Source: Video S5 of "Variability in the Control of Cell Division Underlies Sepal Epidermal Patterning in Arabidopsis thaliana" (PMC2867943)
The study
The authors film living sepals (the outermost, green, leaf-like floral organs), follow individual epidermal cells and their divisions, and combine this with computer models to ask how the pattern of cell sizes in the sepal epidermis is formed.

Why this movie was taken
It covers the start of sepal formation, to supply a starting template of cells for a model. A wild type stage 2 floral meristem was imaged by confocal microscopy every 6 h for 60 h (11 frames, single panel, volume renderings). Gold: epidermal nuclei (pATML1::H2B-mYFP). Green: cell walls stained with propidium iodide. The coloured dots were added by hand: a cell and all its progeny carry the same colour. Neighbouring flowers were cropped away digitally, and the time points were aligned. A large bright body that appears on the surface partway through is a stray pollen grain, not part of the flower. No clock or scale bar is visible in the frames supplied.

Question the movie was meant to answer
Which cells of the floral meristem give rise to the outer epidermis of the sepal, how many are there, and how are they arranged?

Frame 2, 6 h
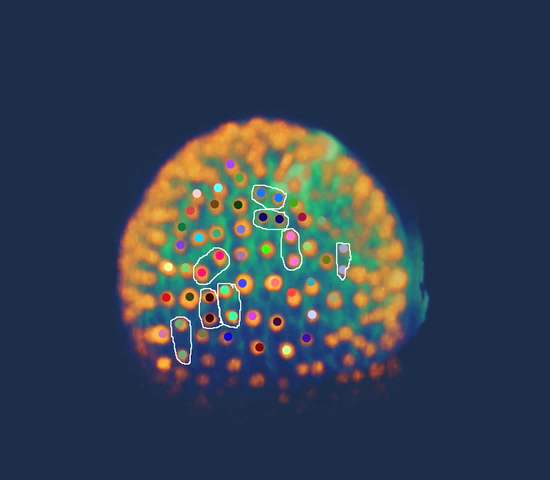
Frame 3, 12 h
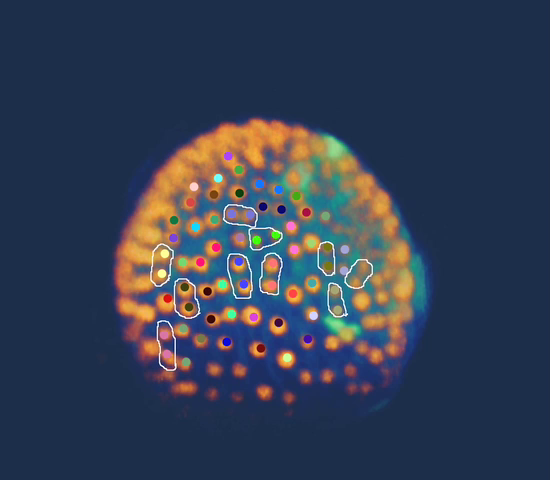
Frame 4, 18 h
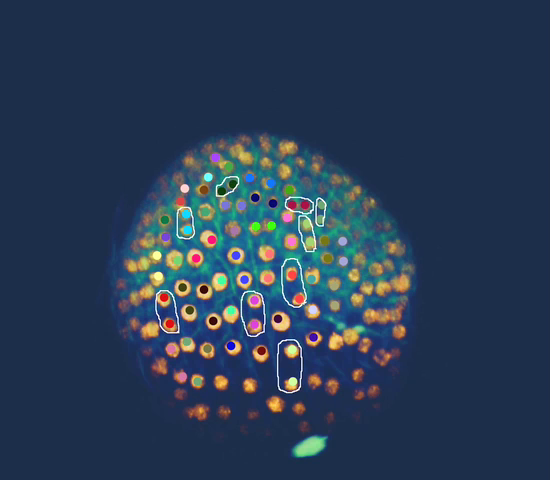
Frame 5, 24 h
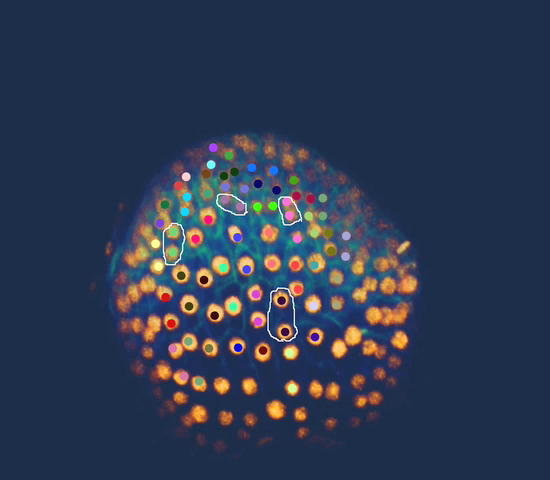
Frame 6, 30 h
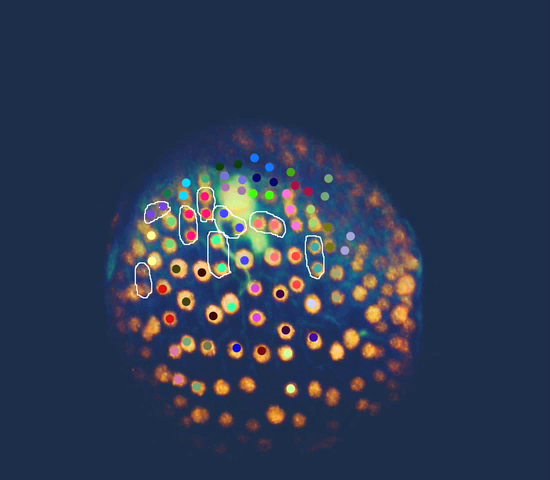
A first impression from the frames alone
A coherent patch of crosswise divisions marks the site of the future rim before any bulge is visible. Seen: most first divisions place sisters along the top-to-flank axis. The neighbouring upper-centre founders that split by 6, 12 and 24 h instead place their sisters side by side or nearly so. At 30 h the upper daughters of the two central clones just below also split crosswise or obliquely. A rounded rim appears close to this zone at 36 h, and the later widening is in the upper flank. Inference: a local switch in division orientation, from a change in wall stress, cell shape or auxin-linked growth, may come before outgrowth and widen the sepal tip. The earliest pairs lie where a dome should be only mildly foreshortened, so projection alone is a weak explanation for them. It is stronger for the 24-30 h pairs. There are few events in one flower.

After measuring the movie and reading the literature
Sideways divisions above the future sepal edge
In one young Arabidopsis flower, seven neighbouring cells near the top of the flank split side by side 12 to 30 hours before a sepal edge is visible, while most cells below split top to bottom; the paper's own outline puts five of these seven cells outside the group that forms the sepal's outer face.

What is missing comes first: no second stage 2 flower, no 3D angle and no boundary marker could be examined. What follows is one flower in projection.

On its flank, most epidermal cells split along the line from top to base. Seven clustered founders in the upper centre do not. The reader's five split at 6, 12 and 24 h with sisters 67-87° from vertical; crimson (90°) and dark green (58°) join at 18 h. A rim is visible at 36 h. Of 31 first divisions, nine exceed 45°; the other 22 are within 17° of vertical. Neighbours are more alike than shuffled angles (Moran P=0.0004). On a fitted sphere the five stay at 65-87°; dark green falls to 48°. So the observation holds. Exceptions are real: pink, beside green, divides lengthwise twice, and sage, above the sepal founders, does so too. Of the two later divisions named, salmon is crosswise and blue only oblique.

The location needs correcting. Figure 3A outlines the founders of the outer sepal epidermis. Five of the seven patch cells lie above it; green and mauve lie inside. Above the outline 5/6 first divisions are crosswise, inside 4/19, below 0/6 (P=0.012 above vs inside; about 0.06 if the straddling cyan cell is moved). By 42 h only green of the seven remains visible. The patch is therefore not chiefly the outer rim. That it is crest, inner face or boundary is inferred, because its cells pass out of sight.

Tissue movement agrees in part. Upper clones spread crosswise and shortened vertically in projection (1.06/0.90 over 0-12 h; 1.15/0.54 over 0-30 h), while clones below lengthened (1.04/1.27; 1.13/1.86). Tilt contributes. Over 0-6 h the upper clones showed no anisotropy, so growth is not shown to precede the first two divisions. Dot-spacing shape does not explain green's division. The cause is untested.

The nearest work opened, PMC3871827, shows circumferential growth and microtubules at inflorescence-apex boundaries. Circumferential microtubules alone would predict the opposite walls, and another study reports isotropic floral meristem growth. What is left as new is the division pattern in the floral meristem before outgrowth. The source paper mentions both orientations only generally; Fig S4 shows another flower. A formed lgo-1 sepal gives a non-significant margin trend, 3/5 against 2/13 (P=0.10).

Deciding test: tangent-plane division angles and lineage in several stage 2 flowers, with boundary and inner-face markers.

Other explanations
1) Rim or tip-widening programme of the sepal itself (first reader): about 20%. For: green, mauve and upper salmon are sepal cells and crosswise; S12 margin trend. Against: 5 of 7 patch founders are outside the outer-sepal outline; pink, at the rim, divides lengthwise twice. 2) Variable meristem divisions that look coherent by chance in one flower: about 18%. For: one flower, few events, isotropic growth reported for the floral meristem, exceptions, fragile outline test. Against: Moran P=0.0004. 3) Projection or tilt: about 5% for the 6-12 h pairs, where the sphere correction is at most 2°; stronger for dark green and the 24-30 h pairs. A flatter, more oblique top was not excluded. 4) Mother-cell long axis: untested, may act together with any of these. The dot-spacing proxy is not decisive: aspect 1.10-1.19 for navy, lavender, mauve, dark green and green, and for green it points the wrong way (long axis 16° from vertical, sisters 76°). 5) Tracking error: about 2%; pairs persist over later frames.

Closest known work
Nearest opened: PMC3871827 (passages). In the boundary of a forming primordium on the inflorescence apex, maximal growth and microtubules are both circumferential, and one early bulge domain also grows circumferentially. Left as new: crosswise division axes, not growth or microtubules, in the floral meristem, clustered above the sepal founders before outgrowth, in one flower. PMC3471073 (passages): isotropic floral meristem growth and apical-basal growth of the inner sepal epidermis; this partly speaks against my reading, as it reports no crosswise zone in the passages read. PMC11246466 (passages): sepal initiation timed by curvature, with a negative-curvature band against the meristem; no measured division angles in passages read. PMC2957402 (passages): ordered boundary microtubules and PIN1. PMC10112895 (passages): division angles in sepal and petal primordia. PMC5084710 (abstract only). Reddy 2004, on oriented divisions at the shoot apex, was seen only as a title in a reference list and not found by search; it may hold a closer precedent.

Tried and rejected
Projection as whole cause: rejected for the 6-12 h pairs under a sphere model, not under an arbitrary surface. Radial reference instead of image vertical, three assumed apex positions: six of seven patch pairs stay 69-89° from radial; dark green drops to about 45° or less, and magenta and purple are no longer crosswise. Growth before the 6 h divisions: tested, not found. Mother shape from dot spacing: inconclusive, and against a long-axis rule for green; edge cells such as bright blue are unreliable. Outline test: loses two-sided significance (about 0.06, by hand) if cyan is moved. S12: P=0.10, not a replication. Low redivision of patch clones is not used as evidence, since most leave view by 36-42 h. Not run: 3D angles, wall segmentation, markers, second flower.

